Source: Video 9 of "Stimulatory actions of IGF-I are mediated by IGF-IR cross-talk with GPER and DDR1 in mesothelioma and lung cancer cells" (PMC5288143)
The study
The authors treat cultured human IST-MES1 malignant mesothelioma cells and A549 lung cancer cells with the growth factor IGF-I or with collagen I, and test the roles of three receptors, IGF-IR, GPER and DDR1, by shRNA knockdown or a DDR1 inhibitor.

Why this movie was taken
It belongs to a set of 12 time-lapse videos of IST-MES1 motility. Videos 7-12 are the knockdown set: cells transfected for 24 h with control shRNA, shIGF-IR or shGPER before treatment. Which shRNA was used here, and whether IGF-I or vehicle was added, is not stated. Single panel, transmitted light in grey, no fluorescent marker. The methods give one image every 10 min for 8 h, played at 10 frames per second; no clock is printed. The printed scale bar reads 100 µm in the first frame and 200 µm, at twice the length, in the last, so the scale is the same.

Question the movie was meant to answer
How much do the cells move and change shape during the recording under this condition?

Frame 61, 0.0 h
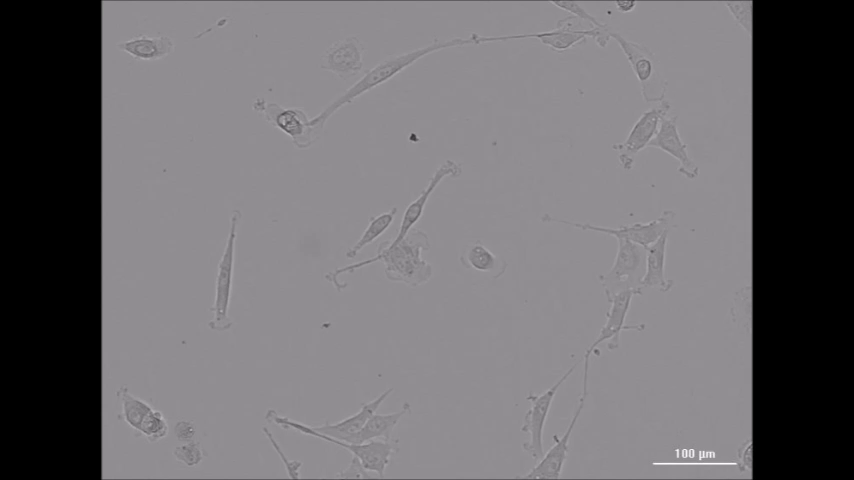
These are human mesothelioma cells, IST-MES1, sparse enough on the dish that most have open substrate to crawl into. Such cells generally move by pushing actin-driven lamellipodia forward, gripping the substrate through integrin adhesions, and pulling the rear in with myosin contraction. IGF-I acting through IGF-IR can drive this machinery via PI3K and ERK signalling. In breast cancer cells DDR1 binds IGF-IR, and silencing DDR1 reduces both basal and IGF-I-stimulated migration (PMC4599258); this study asks whether GPER and DDR1 take part here. The film's opening card reads vehicle and shIGF-IR, so these cells should have reduced IGF-IR and no added IGF-I. The film shows neither how complete the knockdown is nor, alone, what it changes.

The population is already polarised but mixed. Many cells are spindles, and one near the top stretches roughly 300 µm including its thin process, which reaches a neighbour. The central bipolar cell ends in a ruffled, fan-like tip on one side and a thin, hooked process on the other, perhaps a front and a retraction tail. It overlaps or abuts a flat cell with a broad, scalloped lamella. Other cells touch in small groups and chains, while a few are compact, and two small granular bodies at lower left are probably dying cells. Direction and speed cannot be read from one frame.

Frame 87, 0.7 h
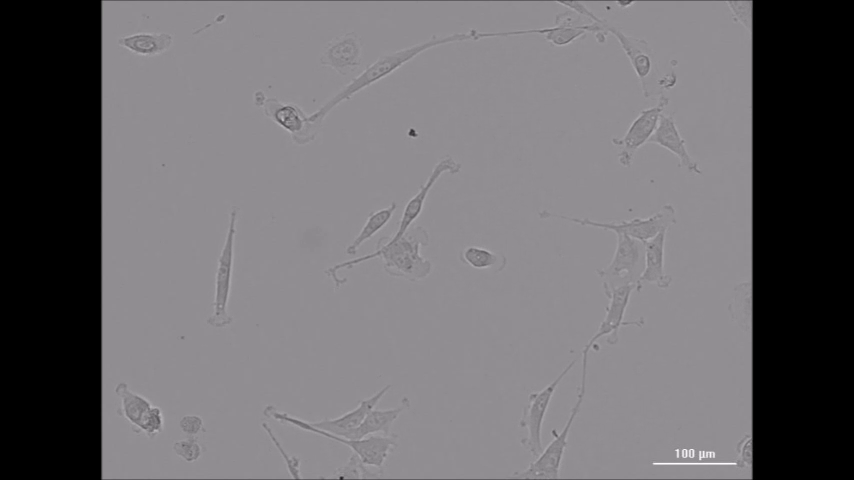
The cells are remodelling their edges much more than they are travelling. After allowing for a small shared shift of the field, most nuclei and adhesion sites stay within a few micrometres of where they began, so protrusion and rear release are probably not yet coupled into net movement. The long spindle keeps its thin process anchored to its neighbour. The central bipolar cell has neither advanced its ruffled tip nor retracted its hooked process, so calling these front and tail remains unproven.

Shape changes are local. The compact cell right of centre lengthens from a rounded to a tapered body behind its thin lamella, probably as it polarises, although its centre barely moves. One of the paired cells at upper right narrows a blunt, ruffled end into a point, consistent with lamellipodial collapse or stretching.

A granular round body appears abruptly beside these cells, more likely a drifting, detached cell than a division. One suspected dying body at lower left shifts without spreading, suggesting loose attachment.

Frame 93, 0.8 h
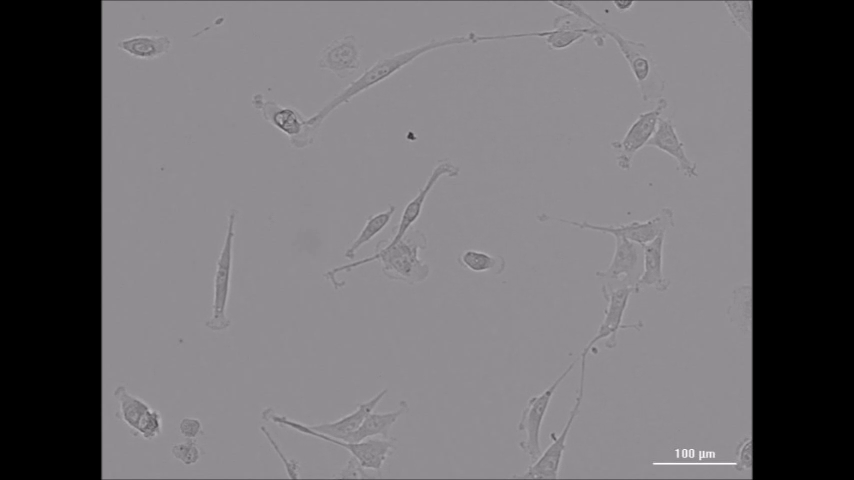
The cells hold their positions over these ten minutes. Once the small shift shared by the whole field, including the dark debris, is removed, the nuclei and process tips are almost where they were. The long spindle still reaches its neighbour, and the central bipolar cell keeps both its ruffled tip and its hooked process, so its adhesions at both ends are holding and neither end has declared itself front or rear. The flat cell beneath it keeps its scalloped lamella, with protrusion and retraction probably close to balanced. The compact cell right of centre also keeps its tapered body and thin lamella without advancing.

The one clear change is that the granular round body beside the upper-right cells has gone. Its brief stay, with no daughter cell or attached remnant left behind, strengthens the reading of a loose, floating cell or fragment rather than a division.

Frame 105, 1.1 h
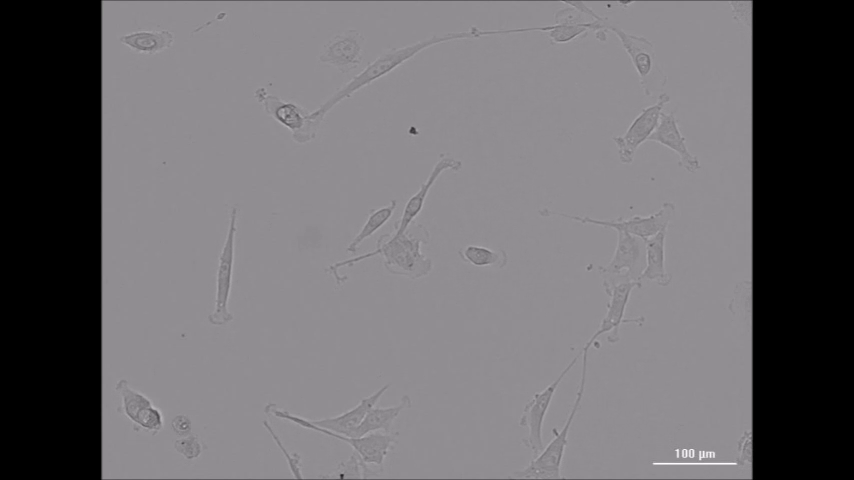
The cells are still renewing their edges without travelling: relative to the dish, most nuclei and process ends hold their positions over these 20 minutes. The long spindle keeps its bridge to its neighbour, and the central bipolar cell keeps both its hooked process and its opposite tip, where only the ruffle outline changes slightly. That fits actin turnover at the edge against adhesions that are not yet releasing at either end.

A small spreading event does occur. The left member of the upper-right pair broadens its lower end, filling in beside the ruffle, probably through new actin protrusion, but its cell body does not clearly follow. The isolated upper-left cell only redraws the rim of a lamella it already had, without extending it.

One suspected dying body at lower left jumps about 14 µm toward the nearby paired cells in the first ten minutes, then stops, while its partner stays put. It also looks rounder, with a dark centre. This brings it back close to where it began at 0.0 h, so the earlier outward shift has been undone. An out-and-back jump without any lamella supports weak attachment rather than crawling, though death remains unproven.

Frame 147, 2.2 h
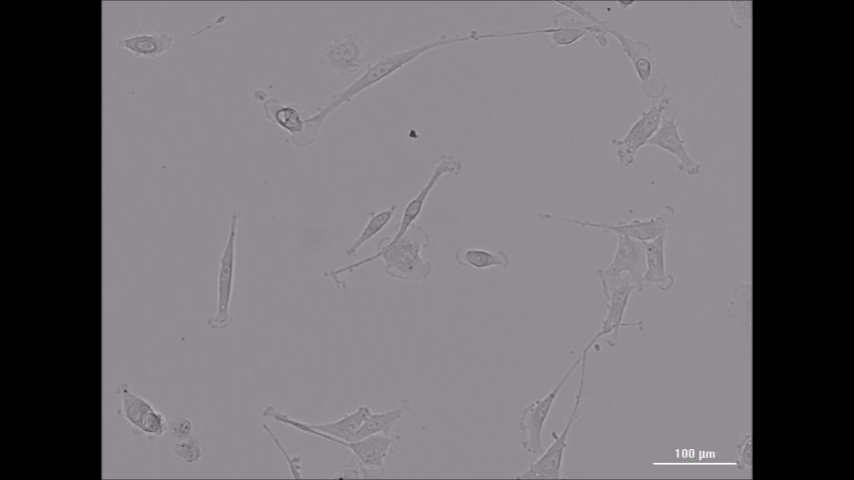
The clearest event is a sudden release in the lower group of cells. The uppermost cell's pointed process creeps back by only about 5 µm up to 1.4 h, then by 1.6 h snaps back by roughly 25 µm into a knobbed stump, which smooths by 2.2 h to leave a total loss of about 35 µm. Slow shortening followed by abrupt recoil suggests that adhesions at the tip weakened and then gave way under tension, with elastic recoil and myosin contraction pulling it in. Gradual actin disassembly alone is less likely. The cell body barely shifts once field drift is removed, so this retraction has not yet become migration.

The compact cell at the left end of the long spindle keeps its thin lamella. The small granular body just beyond that lamella has been separate from it since 0.0 h, so it looks like a loose fragment rather than part of the cell. Another loose granular body rests on the right-hand cluster at about 1.9 h and is gone by 2.2 h. The compact cell right of centre elongates and flattens, with thin lamella at both ends, so it is spreading in two directions without choosing a front. The long spindle and central bipolar cell keep their anchored ends.

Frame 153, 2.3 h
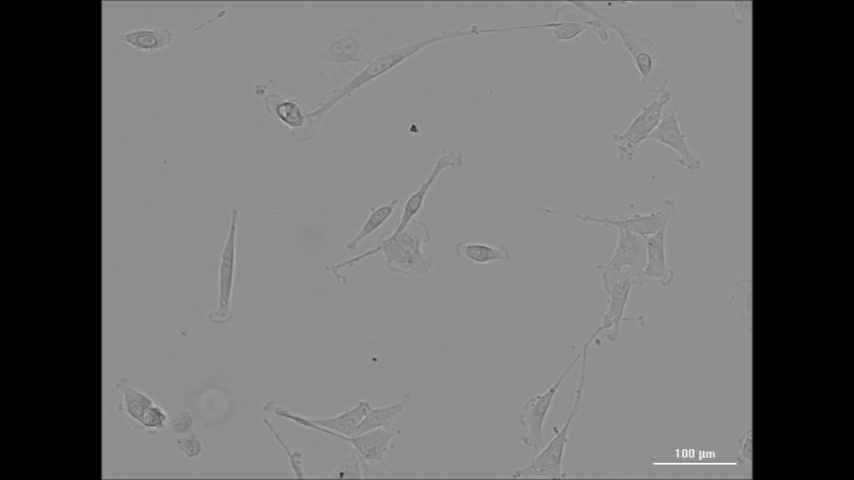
The cells hold their ground over these ten minutes: once the shared shift of about 6 µm is removed, nuclei and process ends sit almost where they were. The central bipolar cell keeps its hooked process and ruffled tip, and the long spindle still reaches its neighbour, so their adhesions are still bearing whatever tension these stretched bodies exert. In the lower group, the cell that recoiled earlier neither re-extends its process nor moves its body away, so that release still has not led to migration.

The small body beside the compact cell at the spindle's left end again looks like a cluster of granules, as it did at 0.0 and 1.1 h, and stays in place on the dish. This favours a loosely held fragment, perhaps shed earlier, over a live protrusion; because it alternates between granular and smoother looks, it is not clearly disintegrating. The compact cell itself keeps its thin lamella and shows no clear sign of dying. The faint, out-of-focus ring newly present near the suspected dying bodies is probably a loose cell floating above the layer.

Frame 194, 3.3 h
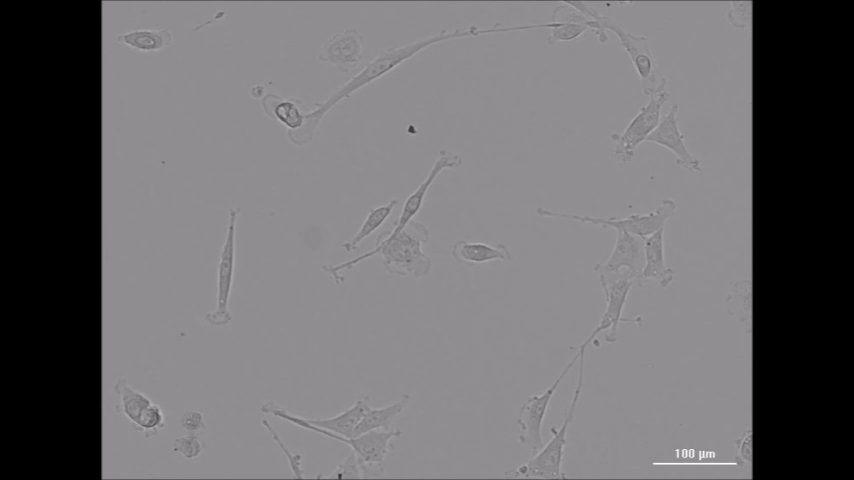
The cells remain anchored through the hour, but two of them meet. In the upper-right pair, the left cell's ruffled upper process broadens and reaches the thin lamella of the cell above by about 2.7 h, and the lamella's rim breaks into small ruffles at the meeting point, as expected for a cell-cell contact. The right cell meanwhile draws its upper corner into a knob-tipped process. Neither body travels. In the lower group, the cell that recoiled puts out a small new ruffle at its stump from about 2.6 h, so that edge is protruding again. The isolated left-hand spindle has a fan-shaped lamella at one end and a tapered process at the other, a shape that often goes with migration, yet neither end gains clear ground. Polarised shape is therefore a poor guide to travel here.

The upper suspected dying body barely moves until 3.0 h, then jumps about 13 µm away from the nearby paired cells by 3.2 h and a further 5 µm by 3.3 h. Another abrupt jump without a lamella strengthens the reading of weak attachment over crawling. Its neighbour stays put. The rounded cell in the nearby pair repeatedly changes its crumpled outline without leaving, perhaps by blebbing or ruffling, so it still appears mechanically active.

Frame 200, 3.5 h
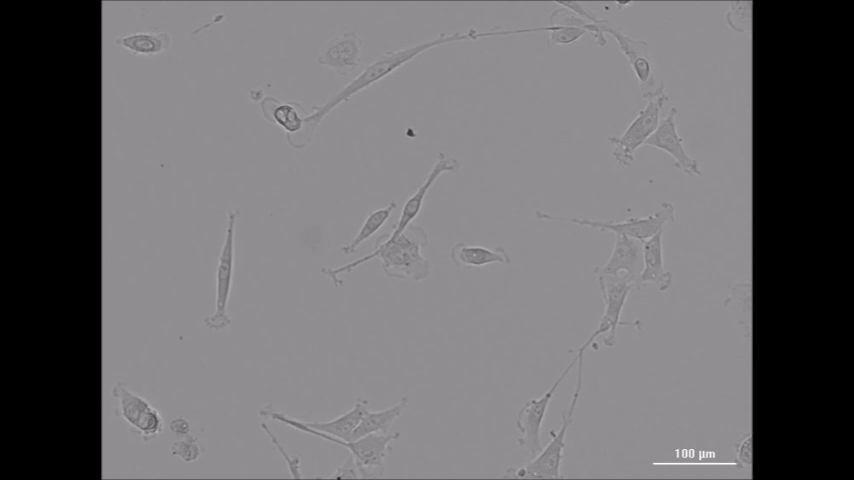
The attached cells keep their grip over these ten minutes. With the shared field drift of about 4 µm removed, the isolated left-hand spindle moves neither its tapered tip nor its fan-shaped lamella. The lamella's scalloped rim is only slightly redrawn, consistent with local actin turnover without net protrusion. The long spindle and central bipolar cell also keep both ends in place.

The exception is the upper suspected dying body at lower left, which moves about 15 µm back toward the nearby paired cells while its partner stays put. It also looks more compact, and no lamella is visible. This cancels most of its outward jump between 3.0 and 3.3 h and returns it to where it sat before, so a body held at one point and swinging or rolling fits better than steady drift in fluid. Ten-minute sampling cannot exclude fast bleb-driven movement or a pull through an unseen tether. Its displacement should therefore not be counted as clear evidence of crawling motility.

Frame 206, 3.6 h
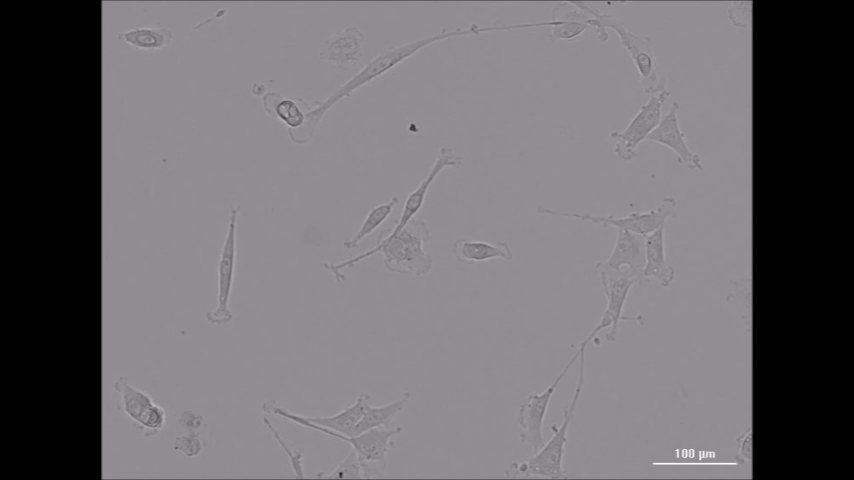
The attached cells still grip the dish over these ten minutes: with a shared field shift of roughly 6 µm removed, the long spindle, the central bipolar cell and the isolated left-hand spindle keep both ends in place. The left-hand spindle's lamella smooths its scalloped rim into a more even crescent without advancing, so actin is probably reorganising along the edge without gaining ground.

The upper suspected dying body swings out again, moving about 11 µm away from the paired cells while its partner stays put. It also turns from a compact, well-outlined body into a fainter, ragged one with a small ring on its outer side, without covering more area, so it is not clearly flattening onto the substrate; a slight loss of focus across the field could add to this. Repeated swings between the same two places fit a loose body on a tether, or a live cell alternately rounding and shifting its weight. Death therefore remains unproven, and the back-and-forth yields little net travel.

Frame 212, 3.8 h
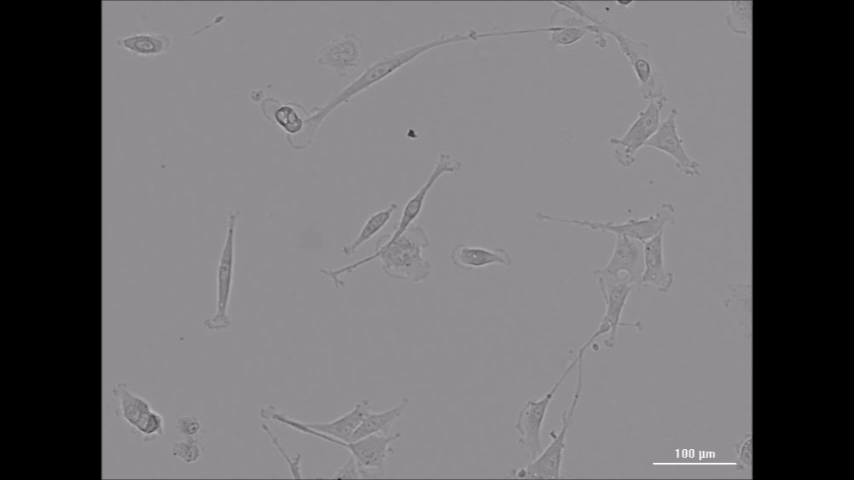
The attached cells still hold their places while renewing their edges: with a shared field shift of about 7 µm removed, their nuclei and process ends stay within a few micrometres of where they were. The central bipolar cell fills the gap between the prongs of its ruffled tip with a thin sheet, probably new branched actin between existing adhesions, but the tip does not advance and the hooked process opposite stays attached. The isolated left-hand spindle's lamella loses its smooth crescent and becomes uneven again, so that smoothing was transient.

The upper suspected dying body stays in place beside its partner. The dark-centred ring on its outer side becomes sharper while the fainter part beside it persists, so it has not pulled itself into a single sphere. Its ragged look is at least not progressing, which argues against breaking up. A body turning over would show this, as would a cell changing shape, and a slightly sharper focus across the field adds to it.

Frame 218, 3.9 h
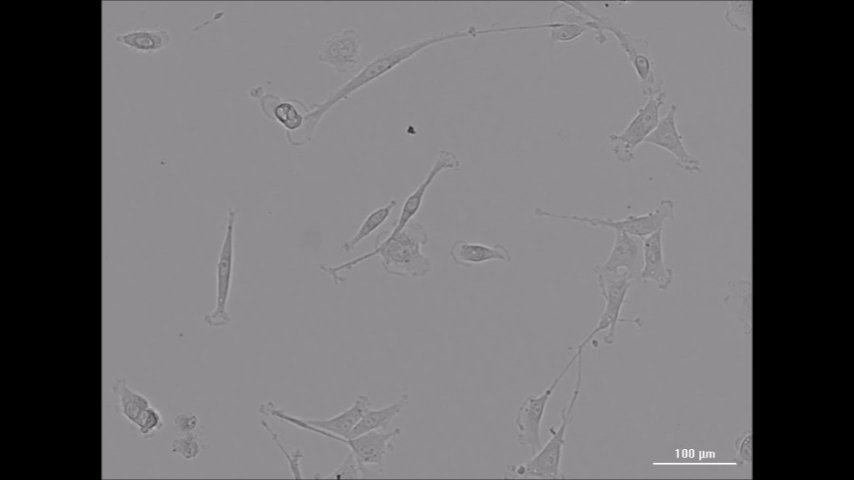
The cells are still reworking their edges without travelling: once the shared shift of about 5 µm is removed, nuclei and process ends stay almost in place. At its ruffled tip, the central bipolar cell turns the sheet that had begun filling the gap between its prongs into a more continuous, rounded fan. This supports local lamellipodial spreading, probably through branched actin growth between existing adhesions. The fan reaches no farther along the cell's axis, the nucleus does not follow, and the opposite hooked process remains attached, so this is still edge growth without rear release.

The flat cell beneath it smooths part of its scalloped rim into a thin crescent on one lobe while keeping the notch beside it, consistent with local actin turnover rather than whole-cell spreading. The upper suspected dying body stays beside its partner but loses some of its round outline, so its shape remains unstable and its viability unresolved.

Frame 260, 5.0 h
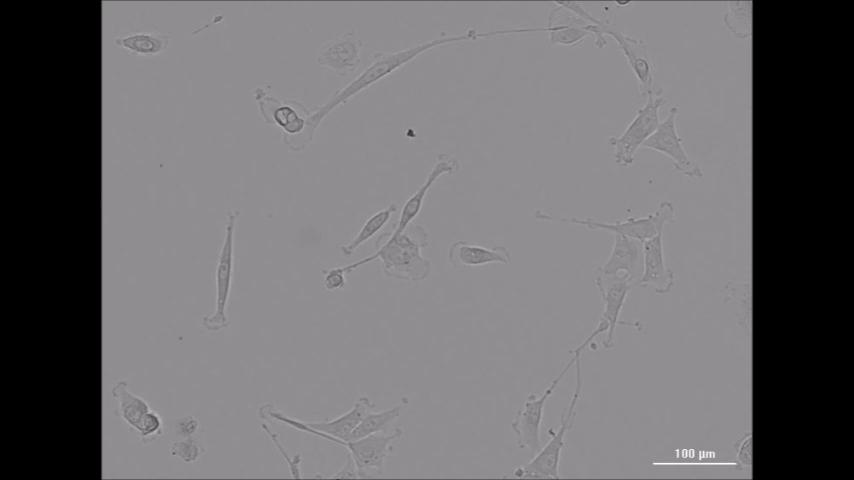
The cells stay anchored through this hour, and the new event is an arrival rather than a migration. At the hooked process of the central bipolar cell, a granular round body about 20 µm across appears between 4.8 and 5.0 h, after the hook had kept its forked shape until then. The process has no swelling beforehand and seems too thin to supply that volume within ten minutes, and its shaft does not shorten. A detached cell that drifted in and settled there is therefore the likeliest reading, as with the transient body at upper right earlier. Sudden balling-up of the process tip is less likely, but the body hides much of the hook. If it stays, it may be adhering.

With a shared shift of about 4 µm removed, the bipolar cell's opposite tip and the isolated left-hand spindle gain no ground, although the spindle's lamella keeps reshaping its rim. In the lower group, the cell that recoiled keeps a small fan of lamella over its old stump, so it protrudes there again without moving. The upper suspected dying body changes its outline repeatedly but ends beside its partner, so its viability stays unresolved.

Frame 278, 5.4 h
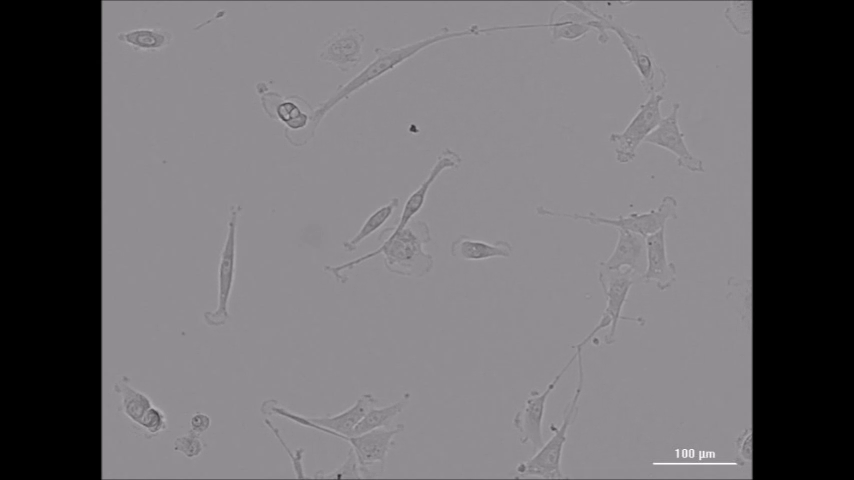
The hooked process of the central bipolar cell proves to be intact: the granular round body covering it has gone by 5.1 h, and the same forked tip reappears with its shaft at full length. The body was therefore a loose cell or fragment that rested there without adhering firmly. Balling-up of the process tip is now very unlikely, and the fork's adhesions withstood the encounter.

The upper suspected dying body stays ragged and faint until 5.3 h, then by 5.4 h becomes a compact sphere with a dark centre and shifts about 15 µm farther from the paired cells, while its partner stays put. It sharpens far more than the rest of the field, so this is not just focus. Rounding and displacement together suggest a weakly attached cell losing its grip, but a loose body rolling over would look similar.

With a shared shift of about 6 µm removed, the attached cells still gain no ground. The left-hand spindle's lamella smooths its rim again without advancing, and the compact cell right of centre broadens its tapered end into a thin, blunt pad, consistent with edge turnover while adhesions hold both ends.

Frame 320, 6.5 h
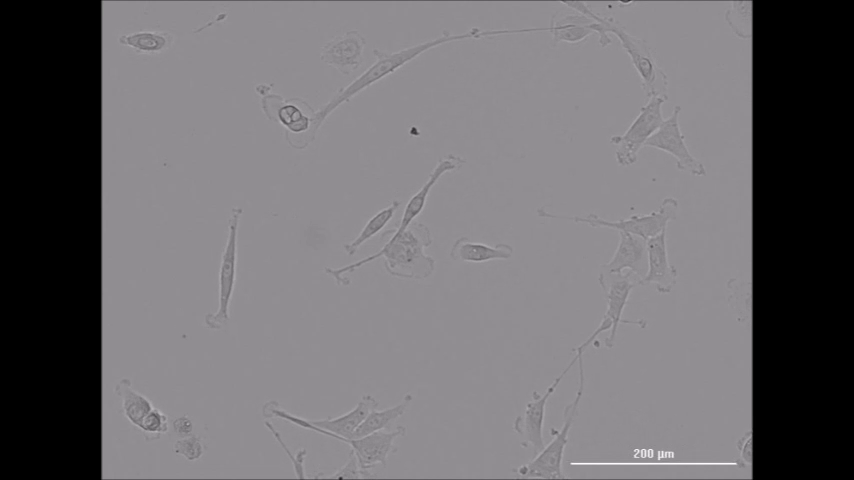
The attached cells still hold their places up to 6.3 h, so edge turnover is not becoming travel. The central bipolar cell loses the fan at its ruffled tip, leaving separate prongs by about 6.0 h, while its fork at the other end holds. The isolated left-hand spindle draws its lamella from a crescent into a rounder pad behind a thinner neck, yet its nucleus does not follow. The compact cell beside the long spindle now contains large, sharply bounded compartments while its thin lamella stays spread, so they could be vacuoles or an engulfed cell without loss of attachment.

The upper suspected dying body springs back about 20 µm toward the paired cells between 5.4 and 5.6 h, stays there until 6.2 h, then moves about 10 µm out again by 6.3 h. This return, with its partner fixed, fits a body swinging on a tether or adhering at one point. Because it shows a compact, dark-centred form at 5.9 h without shifting, the link between rounding and loss of grip is weak. Its fading at 6.0 and 6.2 h coincides with softer focus across the field.

The picture at 6.5 h repeats the one from 5.7 h, so it adds no observation.

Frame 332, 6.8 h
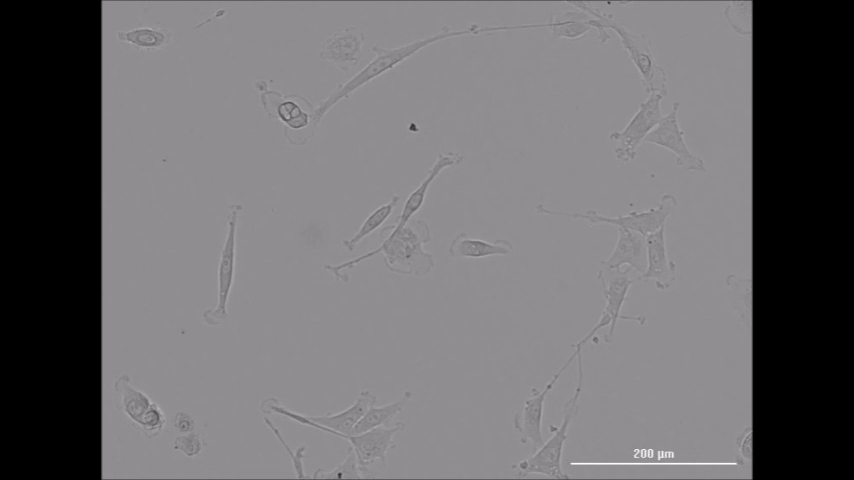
The film shows no new behaviour of the cells over these 20 minutes, because its pictures go back in time. The images at 6.5, 6.7 and 6.8 h are the same ones already shown at about 5.7, 5.6 and 5.9 h, down to every cell edge, with only the printed scale bar changed. The apparent fading and return of the upper suspected dying body therefore replays the earlier cycle in a different order and is not a second one. It cannot be used to decide whether that body's shape changes and jumps are linked, or whether it is alive. Nor is the unchanged footing of the spread cells fresh evidence that their adhesions hold.

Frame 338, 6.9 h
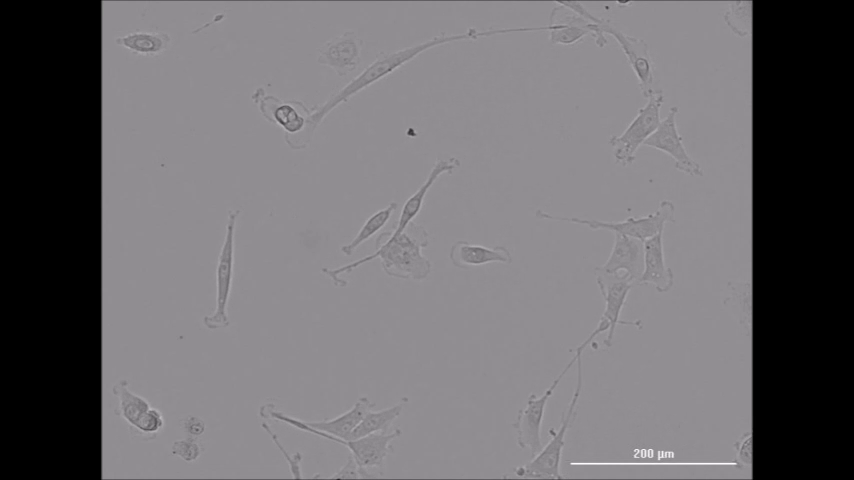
The upper suspected dying body does not swing away here: the picture at 6.9 h is the one already shown at about 4.5 h, so the cells jump back by more than an hour of recorded time between two images. The apparent 15 µm jump of that body, the smoother outline of the rounded cell in the nearby pair, the flatter foot of the left-hand spindle and the changed tip of the central bipolar cell are all differences between the states at 5.9 and 4.5 h, seen in reverse. None of them reports new actin turnover, adhesion loss or movement.

